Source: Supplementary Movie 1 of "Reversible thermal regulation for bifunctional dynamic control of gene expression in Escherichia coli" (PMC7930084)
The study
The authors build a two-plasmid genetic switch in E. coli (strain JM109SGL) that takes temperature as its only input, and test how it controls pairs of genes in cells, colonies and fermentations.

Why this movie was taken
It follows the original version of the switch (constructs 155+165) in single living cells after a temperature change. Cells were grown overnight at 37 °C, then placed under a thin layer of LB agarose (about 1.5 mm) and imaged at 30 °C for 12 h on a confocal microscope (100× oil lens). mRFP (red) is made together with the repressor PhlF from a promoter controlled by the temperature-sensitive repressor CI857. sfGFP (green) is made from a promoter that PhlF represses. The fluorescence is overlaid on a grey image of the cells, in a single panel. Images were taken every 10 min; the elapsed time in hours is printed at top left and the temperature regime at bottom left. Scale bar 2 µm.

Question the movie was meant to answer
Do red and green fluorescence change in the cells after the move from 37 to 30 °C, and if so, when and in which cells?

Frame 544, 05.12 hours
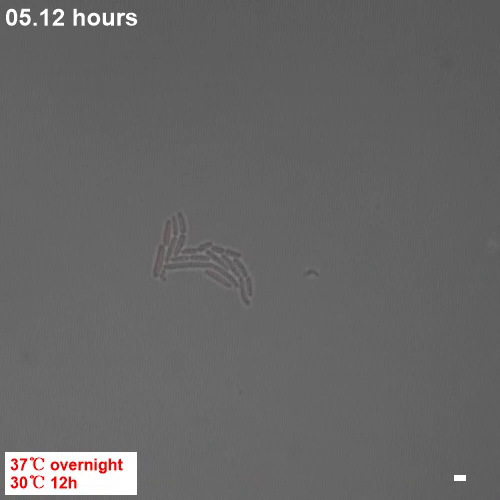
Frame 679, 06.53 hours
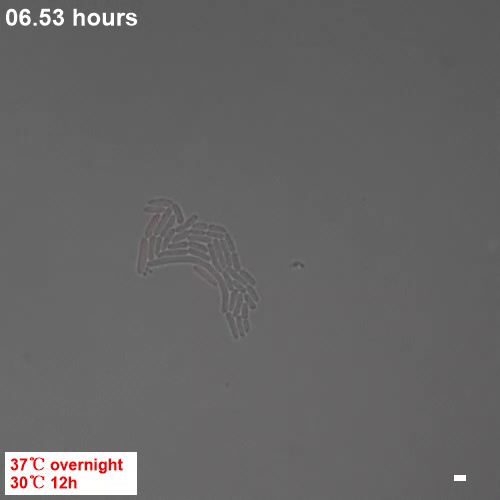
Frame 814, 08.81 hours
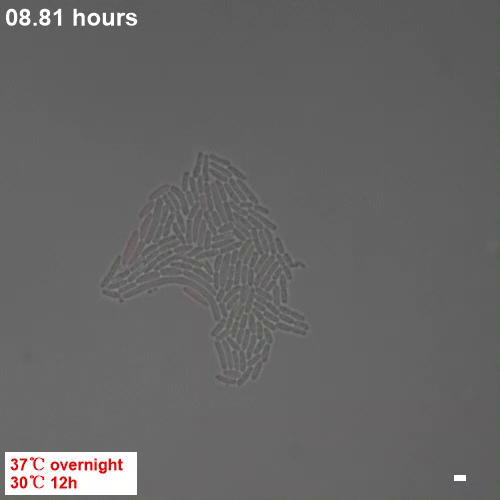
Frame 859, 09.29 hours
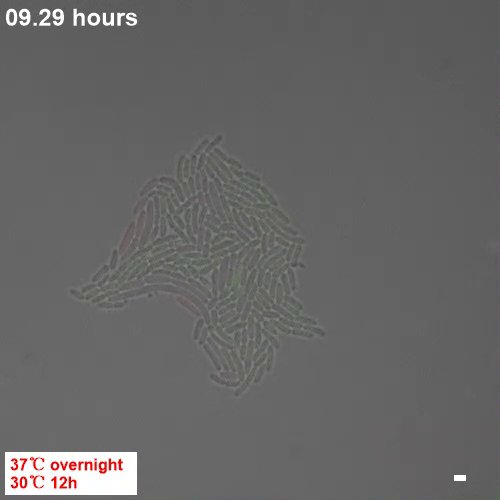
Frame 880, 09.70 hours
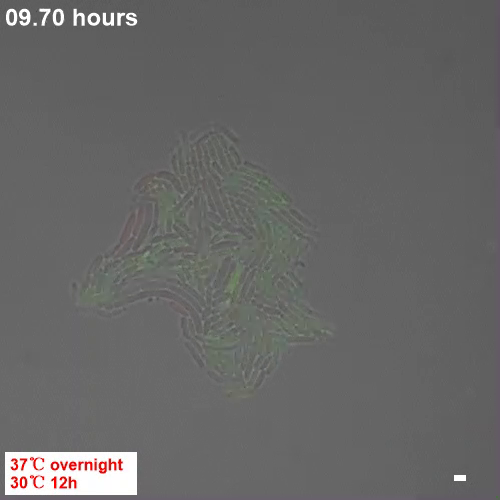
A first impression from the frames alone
Three cells nearly stop growing after about 3–4 h and keep the 37 °C state while relatives go through several more divisions. Seen: three rods stay undivided and retain mRFP with no evident sfGFP to 12 h, although their neighbours grow under the same medium, temperature and light. Inference: growth acts as the circuit's clock, so an arrested cell keeps its mRFP and probably PhlF, giving one genotype two persistent states. The arrest comes after apparently normal early divisions, so it is not simply failure to leave the overnight lag. High mRFP/PhlF load, damage or residual promoter activity could be cause rather than consequence. PhlF was not measured.

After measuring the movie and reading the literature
Three stalled cells keep their old red state
In one bacterial colony cooled from 37 to 30 °C, 3 of the 8 cells present at about three and a half hours stopped growing by about five hours and stayed red without clear green to 12 hours, while most relatives diluted the red away and turned green.

What could not be tested comes first: PhlF was not measured, viability and regrowth were not tested, and there is one founder in one movie. The other three movies I opened carry no reporters.

In this colony 3 of the 8 cells present at 3.4 h stop growing and stay red. They are an upright sister pair and a rod on the concave edge. Before the stop they grow normally: the lower sister goes from 18 to 29 px between 3.2 and 4.2 h, close to the colony's 1.4 h doubling. They stop between about 3.9 and 4.8 h. The rod stays at 28-31 px to 12 h and the pair creeps a little. None divides, while the colony gains about five doublings of area. So this is not a failure to leave the overnight lag.

Their red stops fading when they stop growing. The pair's core red is 7.25 at 5.1 h and 8.4 at 10.2 h. Before that, red over the whole colony fell only from 15.0k to 12.1k while area rose 6.5-fold, so most of the early fading is dilution. Their patches have no green at 12 h, against a colony mean of 30.

Some measurements cut the other way. Summed red in the pair rises 40%, and the rod's axis red rises from 4.7 to 8.3 by 12 h, so weak synthesis cannot be excluded. The pair's axis red at 12 h is 3.9 and 5.7, so retention to the very end is less certain there. More important, long cells beside the rod, where its sister lay, lost most of their red and still have no green at 12 h. Low red therefore does not predict green, and growth is not a complete clock for the second reporter within 12 h. Non-green cells are also not limited to the three.

All three come from the same first-division daughter, about a 7% chance at random. That hints at an inherited cause, no more. Damage, plasmid loss under antibiotics, dormancy and local conditions all remain.

Stopped dilution explains the red without any new mechanism. The source paper already says several generations must dilute PhlF, and its Fig. 2d shows the pair unmarked. Reporter retention in non-growing E. coli is known, and so is lineage-clustered arrest. What is left is a small new case, and a correction: mRFP did not completely disappear in every cell. 'Two persistent states' is not shown.

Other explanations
1. Continued mRFP synthesis in the arrested cells (about 20% as main cause of retained red). For: pair's summed red +40%, rod axis red 4.7 to 8.3. Against: mask grows 21%, pair core rises 16%, pair axis red at 12 h is lower, and colour is compressed beside changing green.

Causes of the arrest, sharing about 100%:
2. Damage, light or protein load, including dying cells (about 40%). For: permanent stop, slight swelling, small dark bodies by U2's tip from 4.8 h. Against: outlines stay intact, red does not leak, relatives under the same light grow.
3. Loss of a plasmid under the antibiotics in the pad (about 20%). For: two plasmids under 'relevant antibiotics'; a delayed stop after normal divisions; loss of the sfGFP plasmid would also remove green. Against: no direct evidence; more than one event needed.
4. Persister-like dormancy (about 15%). Viability untested.
5. Local position or pad conditions (about 15%). For: a dark non-green cell from outside the pair lies against it. Against: other edge cells grow fast.
6. Other or unknown (about 10%).

Display or codec artefact as the whole finding: under 5%, since cells are followed in grey outline as well as colour. Failure to leave the overnight lag: excluded, since they first grew at the colony's rate.

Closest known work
Nearest, PMC2377270 (opened): E. coli preloaded with GFP; growing cells lose it by dilution, non-growing cells keep it constant; the latter were alive and ampicillin tolerant. Same: retained reporter marks non-growing cells. Differs: flow cytometry, cells that failed to restart after stationary phase, no repressed second reporter.

PMC6122811 (opened): growth-arrested E. coli cluster by lineage in time-lapse microcolonies, with discrete shifts in growth rate. Same: arrest clustered in a branch of a growing colony. Differs: high lactose, no thermal switch.

PMC7930084 (source, opened): states dilution of PhlF as the clock for the population.

Abstract only: PMC8291646 (DsRed marker of slow dividers), PMC6112618 (inherited protein aggregates), PMC8858994 (uneven regrowth).

Left as new: only that in this circuit, in one colony, 3 of 8 cells stopped after normal growth and kept the red output, contrary to the movie description.

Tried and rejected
My first draft said the rod's sister branch 'still turned green late'. I had not measured that; a check shows the long concave-edge cells not green at 12 h, so the claim is withdrawn. Their path may cover more than one cell and late identity with the rod's sister is by position, not continuous tracking.

Automatic segmentation merged cells after about 5 h; lengths after that are hand-read. Area at 2.05 h picked the wrong object. Whole-colony red after 4.5 h drifts with background and was not used. Red maxima at 12 h are distorted by green neighbours. Rod mask red after 10 h includes neighbours (154 to 477 px). The impression that arrested cells were redder before stopping was not borne out at 3.4 h. Searches on plasmid loss and on single-cell CI857 switching gave no closer paper.

